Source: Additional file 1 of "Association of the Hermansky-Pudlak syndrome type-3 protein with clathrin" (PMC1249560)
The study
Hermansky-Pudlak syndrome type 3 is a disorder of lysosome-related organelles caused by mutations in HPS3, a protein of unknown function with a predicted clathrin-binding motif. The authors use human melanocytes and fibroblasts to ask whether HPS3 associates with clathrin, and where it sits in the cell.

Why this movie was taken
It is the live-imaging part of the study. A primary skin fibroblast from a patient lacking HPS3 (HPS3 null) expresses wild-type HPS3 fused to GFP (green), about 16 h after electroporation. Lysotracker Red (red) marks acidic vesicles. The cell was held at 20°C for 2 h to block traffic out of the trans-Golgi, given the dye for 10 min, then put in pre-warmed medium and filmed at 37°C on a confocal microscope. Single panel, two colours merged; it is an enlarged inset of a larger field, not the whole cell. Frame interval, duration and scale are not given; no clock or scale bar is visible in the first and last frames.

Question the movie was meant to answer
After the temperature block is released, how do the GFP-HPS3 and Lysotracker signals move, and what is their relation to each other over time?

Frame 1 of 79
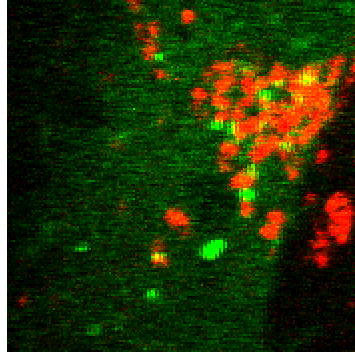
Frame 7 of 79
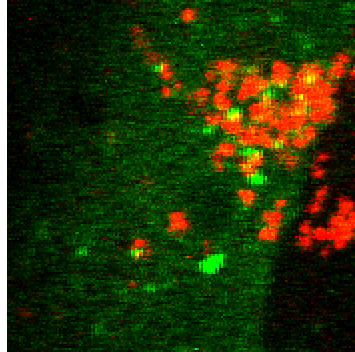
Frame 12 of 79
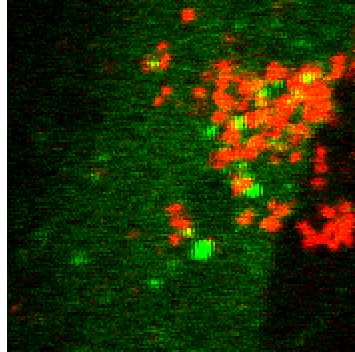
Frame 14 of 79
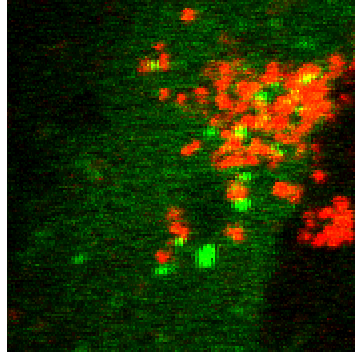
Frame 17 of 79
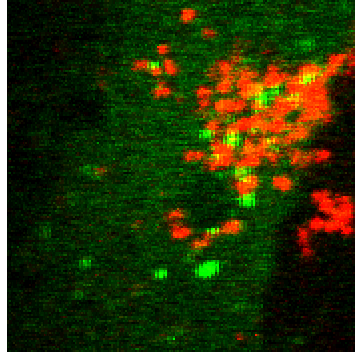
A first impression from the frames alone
One HPS3 compartment holds the cluster-distal face of acidic vesicles for most of the movie, then leaves without them. Frames show a bright HPS3 punctum on the outer end of an acidic projection. It keeps that side whether the projection moves outward (about 7-14) or inward (about 17-21, 63-74), so it leads in one direction and trails in the other. Around frames 76-79 it moves off with no acidic signal following, while a smaller HPS3 patch stays on the cluster. In the arms, contacts often last only a few frames. A fixed side through reversals suggests a polarized tether or docking domain with regulated release, not merely crossing on a track. From other work, BLOC-2 helps target endosomal carriers, so a long-docked carrier is plausible. That this is regulated is inference, and the touched vesicle may have been exchanged unseen.

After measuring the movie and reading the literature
Long partnership of HPS3 spot and acidic vesicles
In one patient cell, one bright spot of the restored HPS3 protein stayed next to a changing set of acidic vesicles for perhaps ten minutes, tending to move with them, and then moved off alone in the last few frames; its seemingly fixed side is what almost any spot at the edge of that vesicle cluster would show.

HPS3 belongs to BLOC-2, which helps endosomal carriers reach lysosome-related organelles. The first reader proposed that one HPS3 spot holds the outer face of an acidic vesicle and is then released in a regulated way.

The tests that claim needs either failed or cannot be run. Three-dimensional contact, the clathrin-motif mutant movie and lifetimes across cells are unavailable. The fixed side failed: arbitrary points just outside the lower cluster edge have nearly the same directional bias (R=0.83) as the spot (R=0.90), and the bearing turns from about -40 to -103 and back to -46 degrees. The single partner failed too: one vesicle seems continuous through frame 21, then the contact rearranges, with a side-on vesicle at 60-65 and another edge from 66. Weaker HPS3 also sits on the opposite end of the first vesicle.

What remains is one punctum, in one cell, with one departure. It stays within 10 px of acidic signal in 75 of 75 frames; the same path shifted in time reaches at most 88%, although a motionless point at its mean position already scores 81%. It shares the outward run of frames 7-14 and the retreat of 17-21 almost one for one, and its vertical steps correlate with adjacent acidic material at r=0.73 with its own pixels masked. It then separates by about 16 px over the last three to four frames, unaccompanied and still bright. Channel offset is about one pixel in the neighbouring cell.

Several measurements count against tight binding. Horizontal correlation is only 0.31, residual motion is as large as the steps themselves, and acidic material 30 px away, or one to two frames offset, still correlates near 0.4. Nor is this spot special: 3 of 5 other contacting green tracks co-move with their red neighbours, one is borderline, one does not. Attachment, the nature of the green structure and the cause of departure are untested, and rebinding cannot be seen.

The source paper reports transient association and joint exit. Figure 2b follows another pair; matching its panels suggests about 8-10 s per frame, hence roughly 10-12.5 min of contact (inferred). The nearest outside comparison opened cites seconds to a minute for recycling-endosome contacts with melanosomes, but in another cell type and with another marker. What is left as new is one long contact, across changing partners, ending alone. Best reading: loose coupling, direct or through shared surroundings, within the association the authors already described.

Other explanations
1. Passive neighbourhood (0.20): spot and vesicles share moving cytoplasm, ER or a microtubule bundle, without binding. For: correlation 30 px away, large residuals, partner changes, two to three other spots behaving similarly. Against: correlation falls with distance, and adjacency is specific to the matching frame.
2. Polarized HPS3 tether with regulated release, the first reader's proposal (0.05). For: shared reversals in f1-21 with what looks like one vesicle. Against: edge null equals the side bias, bearing turns about 60 deg, partner changes, green at the opposite end too, one release at the file's end. Its decisive tests (3D, mutant, lifetime statistics) cannot be run.
3. Overexpression aggregate lying at the edge (0.08). For: saturated spot, a larger green body nearby, authors mention aggregates after 24 h in melanocytes. Against: filmed near 16 h and motile; a GFP-only or aggregate marker is lacking.
4. Only overlap in z (0.02). Co-motion and frame-specific adjacency argue against it; single-plane data cannot exclude a z gap.
A constant channel offset is rejected. A sequential-channel delay is unlikely, because the offset persists when still and keeps its sign when direction reverses.

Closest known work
Nearest opened: PMC1249560 (source). Same cell and same kind of event, transient HPS3-acidic vesicle association. Left as new: the length of one contact (about 75 frames) across changing partners and its lone ending.
PMC4582192 (passages opened): citing Dennis 2015, recycling-endosome tubules contact melanosomes for a few seconds up to a minute. Same: live endosome to lysosome-related-organelle contact. Differs: melanocytes, STX13 tubules, shorter.
PMC11498936 (passages opened): late endosome-lysosome fusion takes 90-250 s in mouse visceral endoderm; a fusion time, no HPS3 and no docking without fusion measured here.
PMC6280653 (passages opened): BLOC-2 needed for recycling-endosome tubules; no such contact found in passages read.
PMC5351877 (passages opened): LysoTracker perinuclear in HPS-5 fibroblasts; fixed distribution.
PMC8186482 (passages opened): tethering and kiss-and-run of late endocytic organelles; no HPS3.
PMC4442807 (Dennis 2015) and PMC3365991 (Bultema 2012): not available.

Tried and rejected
Fixed side: failed against the edge null. Single partner: rejected by eye. Duration as such: several other green tracks also stay near red for 54-79 frames in the dense cluster, identities not all verified, and a static point scores 81%; yet this track exceeds all 70 of its time shifts. Rigid coupling: rejected, residuals match step size. Uniqueness of co-motion: rejected, 3 of 5 other contacting tracks show it. Channel misregistration: suggested by a -10 px cluster cross-correlation, rejected by bleed-through. Static or repeated frames: none. First track lost frame 79, corrected. Not possible here: 3D contact, delCBD movie, HPS5/HPS6 loss, contact lifetimes across cells, rebinding after frame 79. Literature searches gave no direct HPS3 contact-lifetime result.

